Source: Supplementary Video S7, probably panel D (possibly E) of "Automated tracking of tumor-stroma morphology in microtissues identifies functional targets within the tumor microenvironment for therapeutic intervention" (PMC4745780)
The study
The authors grow human prostate cancer cells (LNCaP) with cancer-associated fibroblasts (PF179T) in 3D extracellular matrix, film them live for up to weeks, and use automated image analysis to measure fibroblast growth, motion and branching, and tumour organoid shape.

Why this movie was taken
It belongs to a set comparing a DMSO control with four small-molecule inhibitors at 3 µM. From the file order this is most likely Y11, a focal adhesion kinase (FAK) inhibitor; it could be the other FAK inhibitor, PF-573228. No label confirms this. Left: GFP fluorescence of the fibroblasts (green); the caption says the unlabelled LNCaP spheroids are not visible. Right: segmentation of the same field, with detected fibroblast regions in white. The matrix is a Matrigel/collagen mixture. In these experiments inhibitors were added after 4 days of a 14-day culture. Incucyte imaging was set to one image per hour; the 307 frames carry no clock, and the movie's start time and scale are not given.

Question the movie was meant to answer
How do the number, shape, spreading and movement of the fibroblasts behave over time in a culture given this inhibitor?

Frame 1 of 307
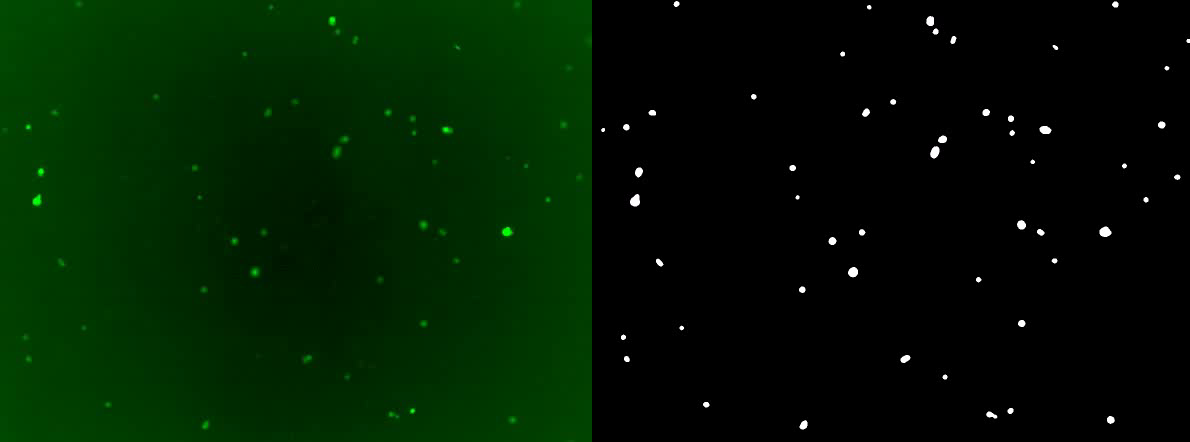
The system is a small piece of tumour stroma rebuilt in a gel: GFP-expressing cancer-associated fibroblasts (PF179T) embedded in Matrigel/collagen with LNCaP carcinoma cells, which are present but unlabelled and so unseen. In such matrices fibroblasts normally grip collagen through integrins, assemble adhesions and pull with actomyosin, so they elongate, branch, migrate and eventually link into networks that can contact and reshape tumour organoids. FAK sits at those adhesions, relaying integrin engagement to Src, Rho-family GTPases and survival pathways and helping adhesions turn over. If the inhibitor here is Y11, as file order suggests, the test is how far spreading, movement and growth depend on FAK.

At this point the fibroblasts are still rounded and dispersed. Several dozen lie mostly singly, with a few close pairs that could be recent divisions or chance neighbours, and the segmentation finds compact round or slightly oval bodies without long processes. This is what cells look like soon after embedding, before they have gained traction on the matrix. It is probably not yet a drug effect: 307 hourly images would span nearly 13 days of a 14-day culture, placing this frame before the day-4 addition, though the start time is not given. Differences in apparent size partly reflect GFP brightness and focal depth.

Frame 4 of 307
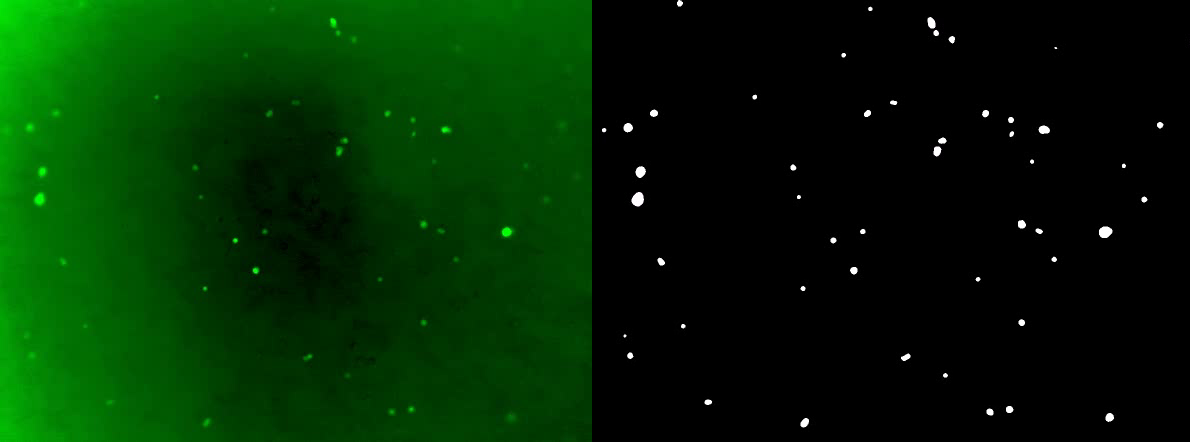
The fibroblasts have not begun to spread or migrate. Over three intervals (about three hours if imaging was hourly), nearly every cell can be matched to its earlier position relative to its neighbours, the close pairs stay together, and none puts out a lasting process. Embedded fibroblasts often need many hours to engage collagen through integrins, build adhesions and polarise, so this quiet spell probably reflects that lag. It says nothing yet about FAK dependence.

The apparent growth and rounding of the cells at the left edge, the shrinking of some central cells and the loss of a few faint ones from the segmentation should not be read as swelling, contraction or death: they arise in the last frame alone, with a jump in background and a change of focus. That abrupt jump might come from plate handling or a medium change, but nothing here identifies it as inhibitor addition.

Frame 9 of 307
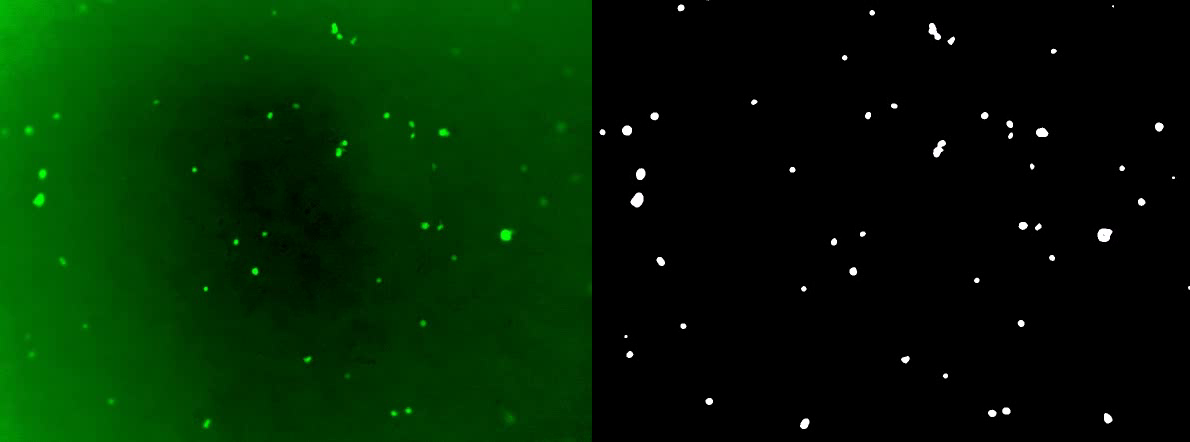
The fibroblasts are still in their pre-spreading phase: over five more intervals (about five hours if hourly) nearly every cell keeps its place among its neighbours and none extends a lasting process. The slight common shift of all cells is movement of gel or stage, not migration. Some larger bodies, at the left edge and the bright one at the right, have lumpy outlines. These could be blebs, early protrusions or small clumps of cells, but they have not elongated. Neighbouring cells, such as the central pair, now merge in the segmentation without clear evidence of contact.

One faint cell left of centre fades early in the interval and does not return, even at a focus similar to frame 4. It may have died and lost its GFP, or moved out of the focal plane; one cell cannot show toxicity.

The background that rose at frame 4 stays high through frame 8 and only now begins to fall. The companion cultures, including the probable vehicle control, brighten within a frame of the same moment, so a plate-wide disturbance such as handling or warming is likelier than a focus fault in this well.

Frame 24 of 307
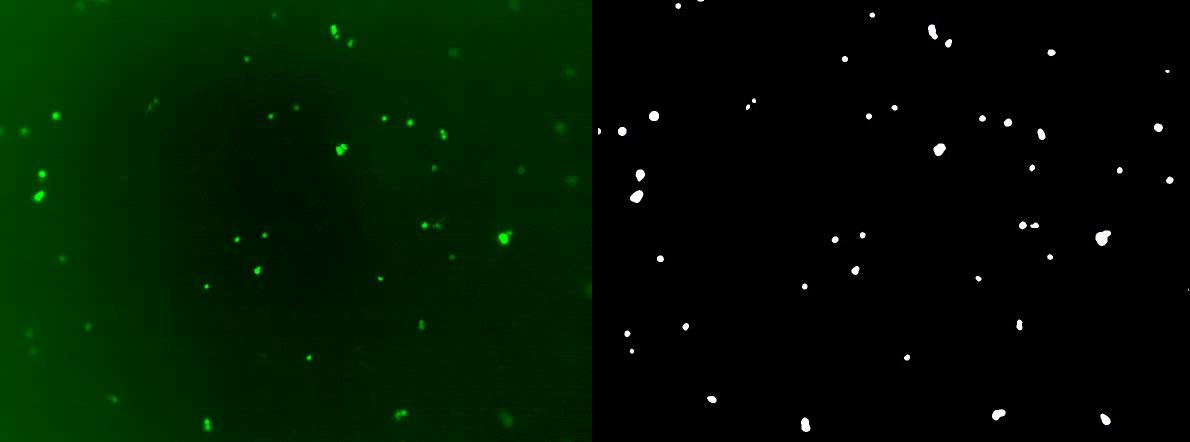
Over about 15 hours, if imaging was hourly, the fibroblasts start to interact locally while most stay rounded and in place. The central pair, whose contact I doubted at frame 9, draws into one compact, lumpy cluster, and the pair near the bottom closes its gap by about frame 17 and stays together. Neighbours may be pulling together through short-range motility or shared collagen, though a 2D view can hide separation in depth.

Shape change is sparse. One faint upper-left cell lengthens from about frame 17 and now appears as two linked spots, either a thin, uneven elongating cell or a division. Another at lower right becomes oval. Neither makes a branched process, so the population has not polarised.

Three weak isolated cells leave the segmentation, one left of centre between frames 11 and 14 and two others by frame 17, and none returns. Death from poor early attachment is plausible, as is movement out of focus. With the addition time unknown, these losses cannot be assigned to FAK inhibition.

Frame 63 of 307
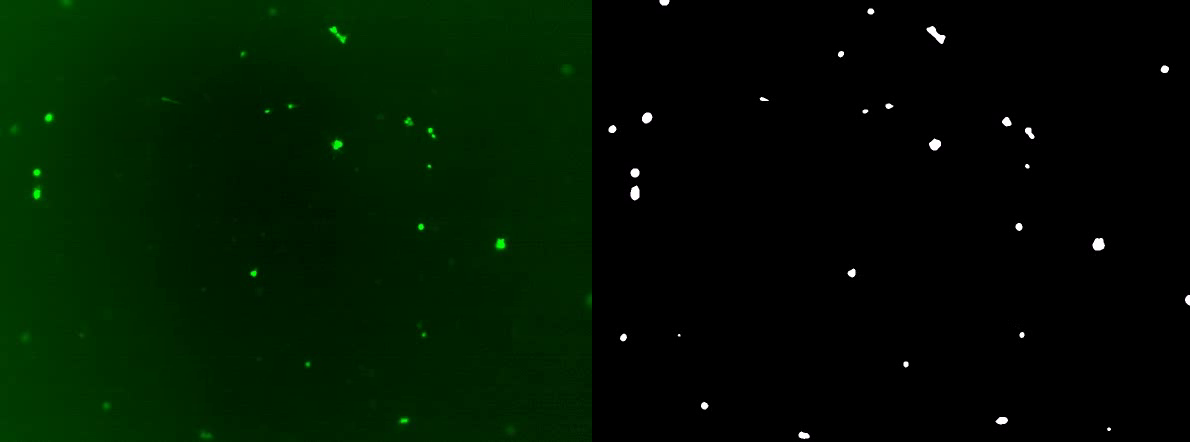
The culture is losing visible fibroblasts faster than it gains spread ones: segmented bodies fall from about 45 to 28 over 39 frames, with only a small part explained by merging. Four cells around the centre disappear between frames 37 and 43, while nearby cells stay sharp. Death of poorly attached cells with GFP loss is plausible, but such near-synchrony also fits detachment or local displacement out of focus. The addition time remains unknown, so this is not evidence of FAK inhibition.

The survivors favour compaction. The top pair joins into a dumbbell by about frame 50, and the bright right-hand body loses its side lobe by then, probably through cohesion and short-range pulling. One upper-right cell lengthens, then rounds again, suggesting protrusion without stable adhesion. The upper-left pair of spots becomes a thin spindle, favouring elongation over the division I considered. The lower-right oval resolves into two bodies, possibly a division, but one then fades. No branched network forms.

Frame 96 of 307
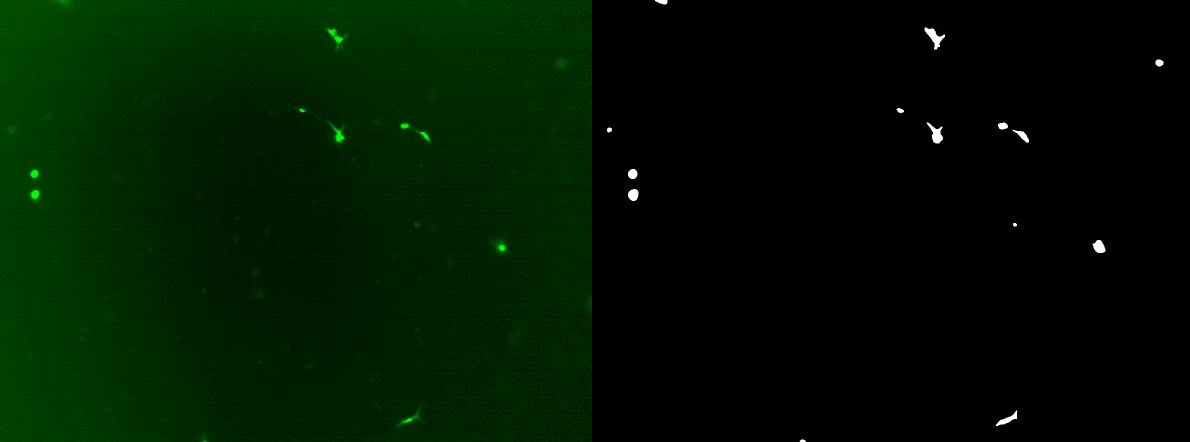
The culture is splitting into fibroblasts that spread and fibroblasts that vanish. Detected bodies halve from 28 to 14, mostly isolated round cells. The bright cell below centre stays compact through frame 85, then is gone by 91, leaving faint specks where it lay; another at right collapses to a small remnant between 79 and 85. With surviving neighbours still sharp, this favours death and fragmentation over focus loss. The upper-left spindle also disappears, so elongation did not guarantee survival.

The central cluster buds by frame 69 and sends a long, thin process toward the small cell above it, nearly or actually bridging the gap by 79 to 85. The top pair becomes branched, the bottom body forms a spindle, and an upper-right cell stretches toward its neighbour. Compaction, which I stressed at frame 63, was therefore not their endpoint. Integrin traction and actin-driven protrusion have probably become stable enough to hold extensions. If filming began at plating, hourly imaging reaches day 4 only now, so these losses would predate inhibitor.

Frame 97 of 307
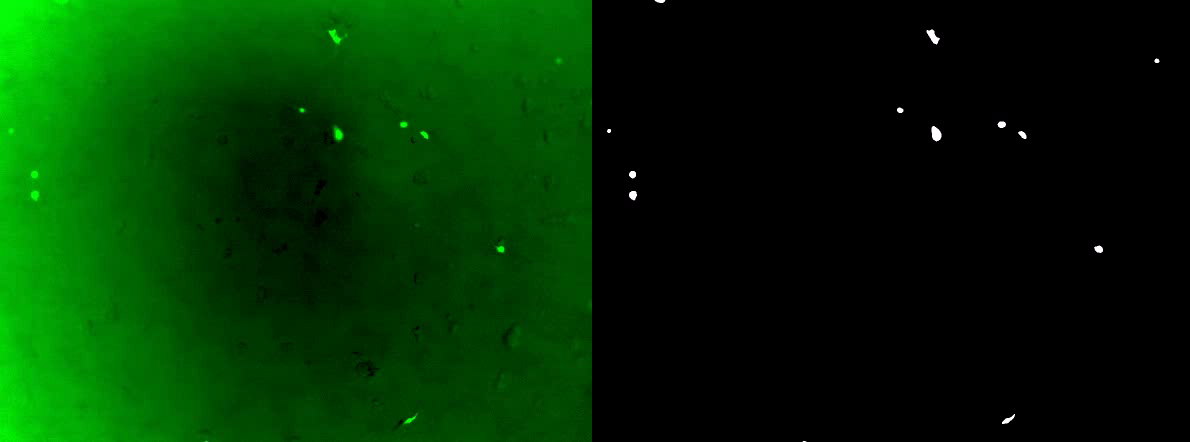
The culture has probably just been handled, most plausibly for inhibitor addition. Background fluorescence rises sharply across the field in one interval, and counting hourly from plating puts this at day 4. The companion cultures, including the probable vehicle control, brighten at this same frame, so the cause is plate-wide, such as a medium change, rather than a fluorescent compound in this well. The rise resembles the shared one at frames 4 to 8, so brightening alone does not identify inhibitor. Small dark bodies now stand out, probably unlabelled LNCaP cells or clumps, or debris, excluding or blocking the fluorescence.

The fibroblasts themselves have not clearly responded. They keep their places; the top pair stays angular and the bottom cell a spindle. The central cluster's long process and the upper-right cell's tail are no longer visible, but round cells shrink in the segmentation too, and blurred cells at both edges sharpen. Lost contrast and changed focus therefore explain this better than retraction, although disturbance of adhesions during handling could contribute. The tiny remnant at right drops below detection; that is not a new death.

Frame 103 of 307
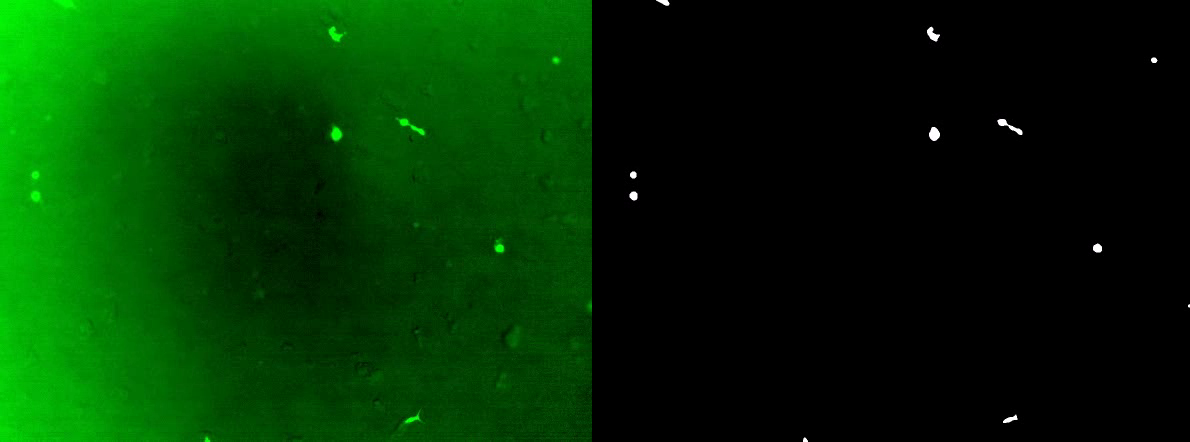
The surviving fibroblasts can still extend and connect after the presumed handling. The two upper-right cells join through a process that appears around frames 99 to 100 and thickens by 103, when the nearer cell also sends a short tail the opposite way. Since one had already stretched toward the other by frame 96, part of this is the earlier link regaining contrast as focus drifts, which supports my doubt that it retracted. The bottom spindle also remodels its ends.

The central cluster behaves differently: its process does not return, it rounds from a pear shape, and the small cell above it loses all its signal between frames 98 and 99 while neighbours stay sharp. Sudden lysis fits this best, though detachment out of focus or being pulled into the cluster is possible. The faint left-edge cell also fades out.

The raised background persists here but has already fallen in some companion cultures, as expected if each well settles at its own pace after a shared disturbance. If inhibitor was added at frame 97, protrusion was not blocked within about six hours.

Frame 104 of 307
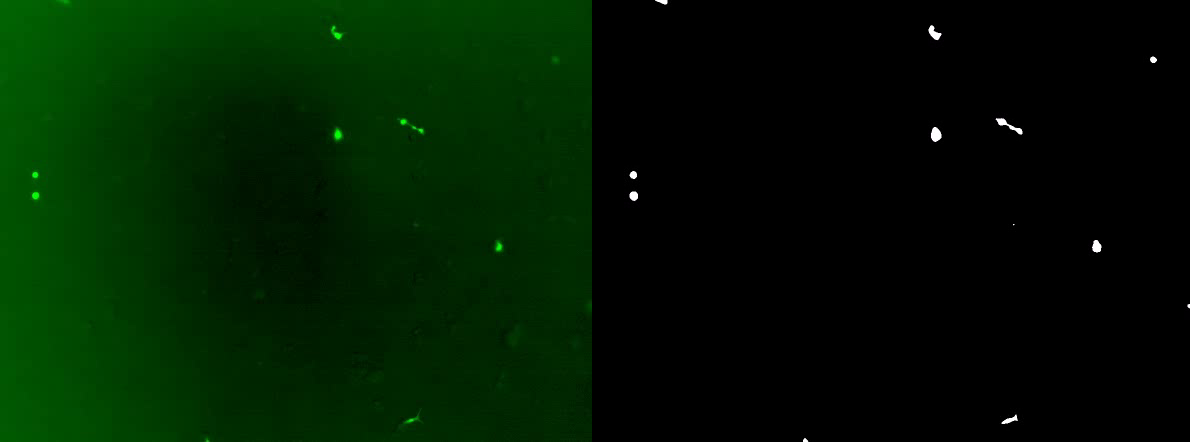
The surviving fibroblasts stay essentially as they were. Every detected cell keeps its place, the two round cells at left remain rounded and separate, and the bottom cell is still a spindle. The upper-right pair is still linked, now by a thinner, beaded process, so the connection survives at least this interval, though lower signal could account for the thinning. The right-hand cell changes from round to slightly pear-shaped, but one frame cannot separate early protrusion from a focus change. The new speck in the segmentation was already faintly present, so it is not a new cell.

What changes is the background, which falls sharply across the field in one interval. The companion cultures brightened together at 97 but lose the glow at different frames, between 99 and 104. A shared disturbance followed by separate settling, for instance of focus, temperature or exposure, fits that pattern better than a second handling or uptake of a fluorescent compound. The day-4 handling therefore still stands, though whether inhibitor was in the medium is not shown.

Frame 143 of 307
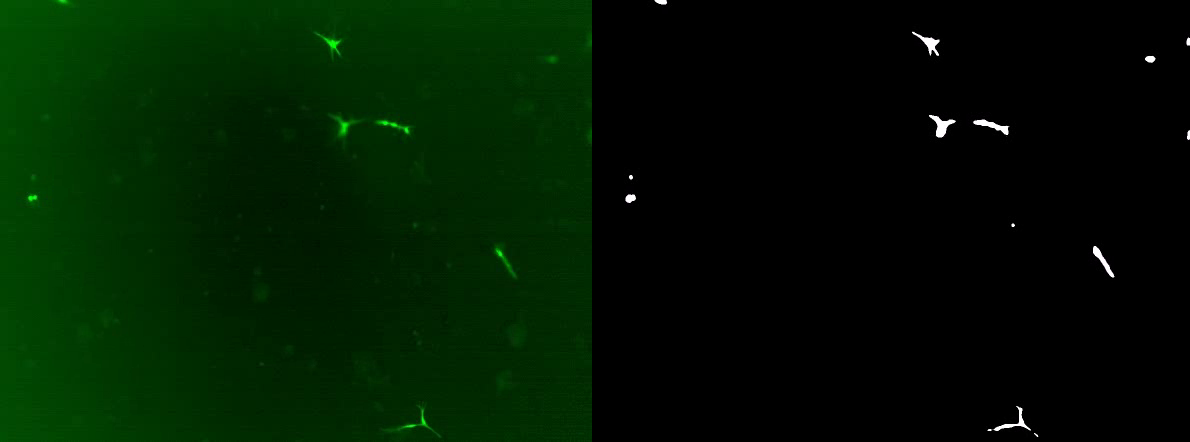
The surviving fibroblasts have moved from compact or simple spindle shapes to branched, polarised ones over about 39 hours, if imaging was hourly. The bottom spindle grows a third arm and the central cluster puts out forked processes by frame 123. The top pair becomes star-shaped by 130, and the right-hand cell turns its short tail into a spindle by 143, so its pear shape at 104 may have been early protrusion. Arms that last many frames suggest adhesions holding actin-driven protrusions against the matrix.

The upper-right linked cells also advance toward the central cluster. Their leading end extends first, then the far end shortens by 143, as in traction followed by rear retraction. The cluster reaches back: from about 124 to 131 it sends a thin process into the gap, which a faint arc nearly spans by 140, so the cells extend toward each other.

At left, one round cell loses most of its signal between 107 and 108, leaving a remnant, probably death by membrane rupture. Its neighbour never spreads. It bulges on one side from about 123 and is two-lobed at 143, which looks more like blebbing or slow fragmentation than division.

Losses have slowed, with no clear proliferation. If a FAK inhibitor is present, these cells still spread and branch.

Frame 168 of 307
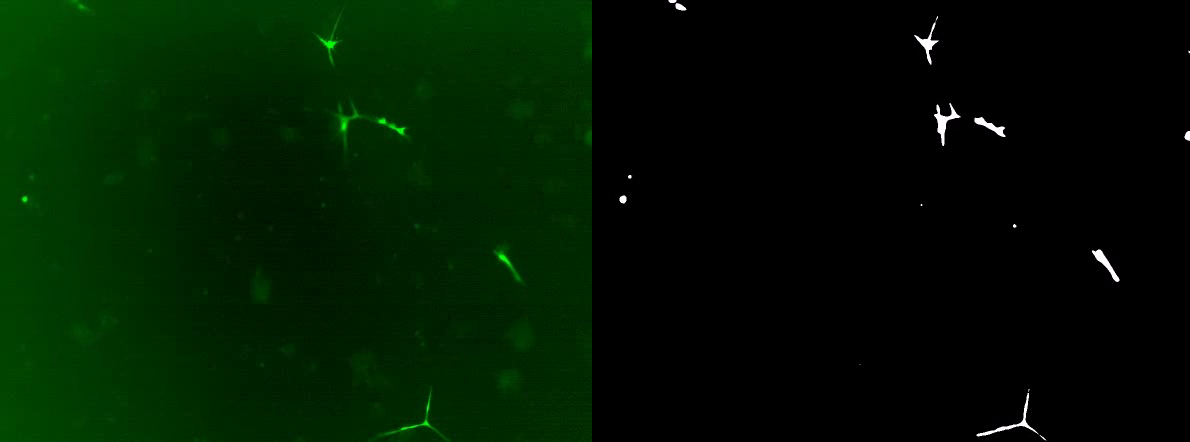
The surviving fibroblasts now put their effort into arms rather than travel. The bottom cell lengthens its upright arm mainly between frames 147 and 155 and then holds a three-armed star. The central cluster sends a process downward by 151 and adds short upper branches by 160 to 168, and the top cells gain a long upward arm over the same period. Most cell bodies barely move, so the arms probably anchor in several directions and balance one another's pull. A partial block of adhesion turnover by a FAK inhibitor could also give long arms with little migration: fibroblasts lacking FAK turn over adhesions poorly and move less (PMC3430618).

The linked upper-right cells stop advancing and become knobbly, while the faint process from the central cluster strengthens and now seems to reach them, though overlap in depth is possible.

The left lobed body shrinks to one small bright sphere by about 147 with a hazy smear beside it, which fits shedding or fragmentation rather than division. The faint round upper-right cell loses all its signal between 162 and 163 while nearby clumps stay unchanged, so sudden lysis is likelier than focus loss. No clear proliferation appears.

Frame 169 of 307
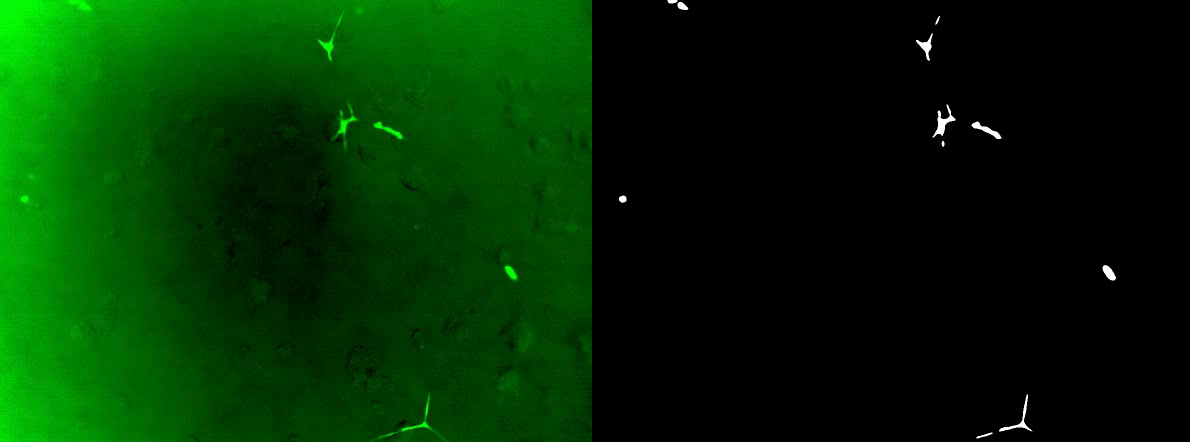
The culture has probably been handled again, most likely fed. The background rises sharply across the field and unlabelled dark bodies reappear, as at frame 97, and the companion cultures brighten at this frame too. These shared jumps are 72 frames apart, which by hourly counting from plating puts them at days 4 and 7. That regularity fits a medium-change schedule, although it does not identify inhibitor addition.

The right-hand fibroblast goes from a spindle to a short oval as its upper end draws in toward the lower. Lost contrast may hide a thin tip, but the bottom star keeps its fine arms, so real retraction is plausible. Handling could have weakened adhesions while actomyosin kept pulling; early mitotic rounding is also possible. In the probable vehicle culture the detected fibroblast area also drops at this frame, so whatever happens here need not involve a drug.

The central cluster's long lower arm and the faint bridge to the upper-right cells are no longer resolved, which raised background or refocusing could explain. Cell bodies stay in place, with no clear new death.

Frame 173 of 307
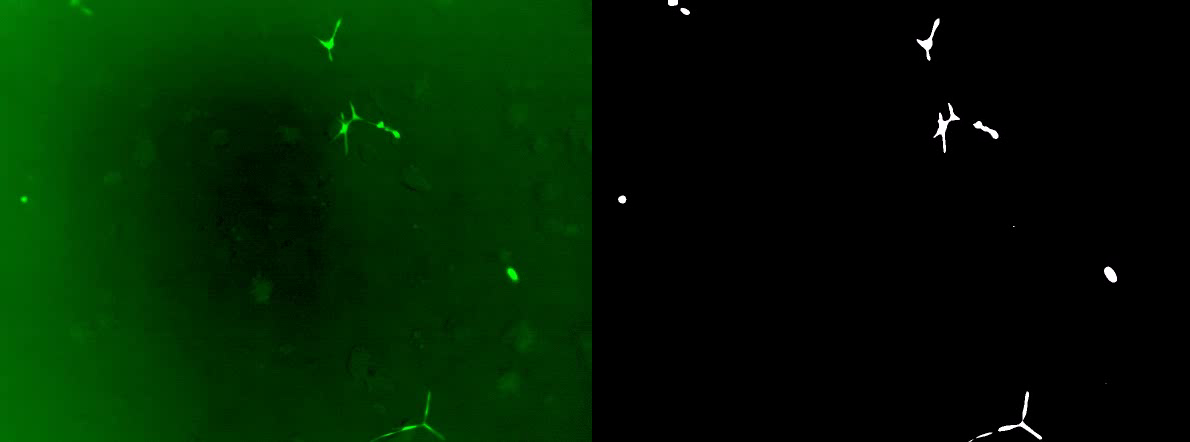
The branched fibroblasts come through the presumed handling with most of their arms intact. As the background falls abruptly at frame 173, the central cluster's lower arm, already returning by 171, is clear again, and a thin process toward the upper-right cells is resolved. Low contrast or focus had therefore hidden these extensions, and the bottom star also keeps its three arms. The cluster still does not clearly join its neighbour.

The right-hand fibroblast stays a short oval even with contrast restored, which supports real retraction. It has not divided over about four hours, if hourly, making ordinary mitotic rounding less likely. The top cell's upward arm looks slightly shorter and thicker at its tip, and the upper-right pair more beaded, perhaps from local contraction, but one clear frame cannot establish that.

The temporary background rise resembles frames 97 to 103, so a brief effect after handling, or an imaging change, fits better than a lasting fluorescent compound. No fibroblast is clearly gained or lost.

